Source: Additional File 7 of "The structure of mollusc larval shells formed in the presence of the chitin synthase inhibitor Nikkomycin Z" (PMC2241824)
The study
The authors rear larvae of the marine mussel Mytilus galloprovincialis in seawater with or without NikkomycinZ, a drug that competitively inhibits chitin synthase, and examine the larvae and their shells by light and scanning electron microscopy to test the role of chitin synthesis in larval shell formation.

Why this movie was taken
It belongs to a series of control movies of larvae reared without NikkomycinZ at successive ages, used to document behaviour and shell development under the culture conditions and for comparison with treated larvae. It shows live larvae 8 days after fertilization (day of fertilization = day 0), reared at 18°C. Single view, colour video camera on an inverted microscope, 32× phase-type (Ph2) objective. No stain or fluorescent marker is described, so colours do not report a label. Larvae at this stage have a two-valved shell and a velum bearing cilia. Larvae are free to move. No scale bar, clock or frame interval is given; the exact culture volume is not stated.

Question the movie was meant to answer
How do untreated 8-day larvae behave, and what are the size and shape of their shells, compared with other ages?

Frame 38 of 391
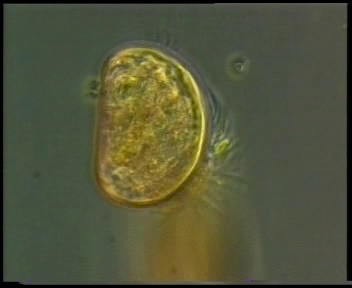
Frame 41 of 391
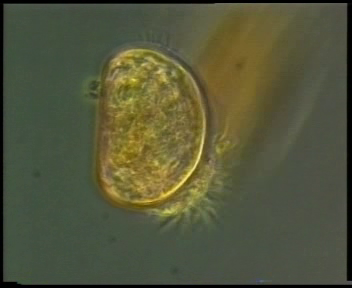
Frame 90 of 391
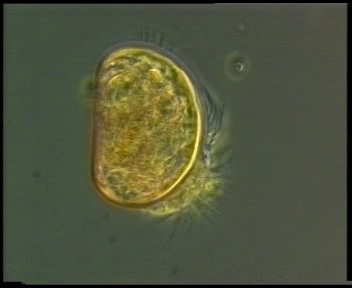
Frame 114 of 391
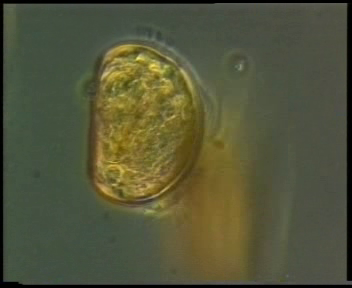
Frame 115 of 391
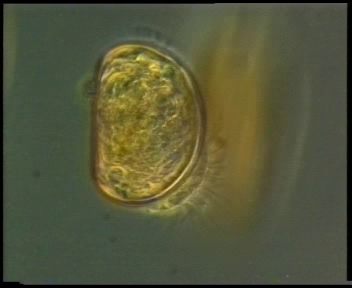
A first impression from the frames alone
The velum carries a particle to the mouth region, holds it, sends it back out, and does the same again. Frames show a compact greenish sphere moving stepwise along the velar edge to mid-ventral and resting among long curved cilia (about 34-55). It then moves back anteriorly, is outside the cilia by about 61, and a bright spot is soon back on the velum. A sphere travels the same route, is held at the same place (112-126) and is thrown clear by about 134. Swallowing is never seen. From other work, bivalve veligers capture and transport food in ciliary bands and can reject particles. The unusual part is the reversed transport along the same edge, seen twice, and the apparent recapture of a rejected item. That would suggest post-capture selection without a lasting memory of the particle. That it is the same particle, and why it is rejected, are inference.

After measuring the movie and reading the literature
Mussel larva recaptures a particle it released
One resting mussel larva carries a green particle along its ciliated swimming organ to a fixed spot, holds it, lets it go, catches what is very probably the same particle a few frames later, holds it at the same spot, and then loses it, with no swallowing seen.

What cannot be tested here comes first: why the particle is released, and whether the larva selects at all. There is one larva, no clock, no scale bar and no choice of particles.

A bivalve veliger catches cells with cilia on its velum and passes them towards the mouth. This control movie, made to show shell size and motility, happens to include one resting 8-day mussel larva with its velum in profile, handling a green particle.

The first reader's event is real. The particle is on the velar edge by frame 3-5, earlier than reported. It creeps along the edge, reaches a spot among long curved cilia by 31-32 and stays, turning, until about 55. It leaves fast and is outside the cilia at 61; within two to four frames it is back on the edge. It dwells, creeps in, is held at the same spot until 126, and is thrown clear by 131-134. So 2 of 2 holds ended in release, and 1 of 2 releases in recapture. Afterwards the velum is still in view and empty, which excludes a velar fold.

That it is one particle is very probable, not proven: in-focus diameters are 13.2-14.3 px in the first hold and 11.8-13.4 px in the second, but it is blurred in frames 57-60. My fixed-window colour signal does not help, because its baseline comes from the empty frames and the shell rim lies inside the window.

One part of the reading fails. The outward leg is not reversed transport along the edge. It takes five to seven frames and ends in open water, against tens of frames inward. The larva's own inflow can bring the particle back, so neither selection nor lack of memory is needed. Size is a plausible reason for refusal: the particle is about 8% of shell length, roughly 8-11 um on an assumed shell length. Jamming, quality, and for the first release a larva swimming past at about 52-56 remain open. The holding site as mouth region is inferred.

I saw no second example in five other movies, sampled rather than tracked. The source paper mentions feeding with phytoplankton but, in the passages searched and Figures 1 and 4, not capture or rejection. The nearest opened paper shows bead rejection and one immediate recapture in a nemertean larva. What is left as new is a repeated full cycle in one bivalve larva: a clear single case of a known kind.

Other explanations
(a) Two different particles: 10-15%. For: blur 57-60, low contrast 63-66, second-hold diameters slightly smaller. Against: visual continuity 61-65, same route, no second free green particle seen in the crops. (b) Mechanical jamming and slipping free, not active rejection: about 30% as the cause of release; turning in place and rapid exit do not decide it. (c) Selection by chemical quality: about 15% as cause; untested. (d) Disturbance by passing swimmers: about 15% for release 1, since an out-of-focus larva enters at about 52-56 (a check and the supplied frame 56), just before it; about 5% for release 2, where no larva is seen in frames 126-136 and frame differences are low. Against in general: larvae passing at 38-41 and 113-116 do not dislodge the particle. (e) Velar fold or tissue: under 2%; it leaves and is absent afterwards. (f) Object in another focal plane: under 3%; follows the velar edge and stops at the same place twice. (g) Alga swimming by itself: about 5%.

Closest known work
Nearest opened: PMC3751302, How the pilidium larva feeds (passages by keyword). Same: rejection of captured beads, and one captured cell that escaped the buccal funnel and was recaptured at once. Differs: nemertean, muscular funnel feeding; here a bivalve velum, two full carry-hold-release cycles at one site. That repetition is all that is left as new. Also opened by keyword: PMC3867405 (Crepidula veliger, bands and food groove, no rejection in passages), PMC7017327 (opposed-band feeding review, no veliger rejection in passages), PMC5491265 (bivalves fed mixed algae, ingestion and rejection inferred from biodeposits, no particle tracking). PMC6083724: search opening only. From memory, not opened: Strathmann and Leise 1979 (cited), Gallager 1988 on particle manipulation in a bivalve larva, Sprung and Riisgard on Mytilus larval particle size; these probably describe rejection and may include recapture.

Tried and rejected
Automatic spot maximum followed the shell rim in many frames and was replaced by a seeded centroid, which refines eye-set positions and is not independent proof of identity. The fixed-window signal drop after 134 was dropped as evidence because its baseline is taken from those same frames; the visual control in a check is used instead. Cuts and duplicate frames: none in the interval. Repeats later in the main movie and in five others: none seen. Six literature searches found no open paper tracking this in a bivalve larva; that is a limit of the collection. My first draft said eight searches; six is correct.

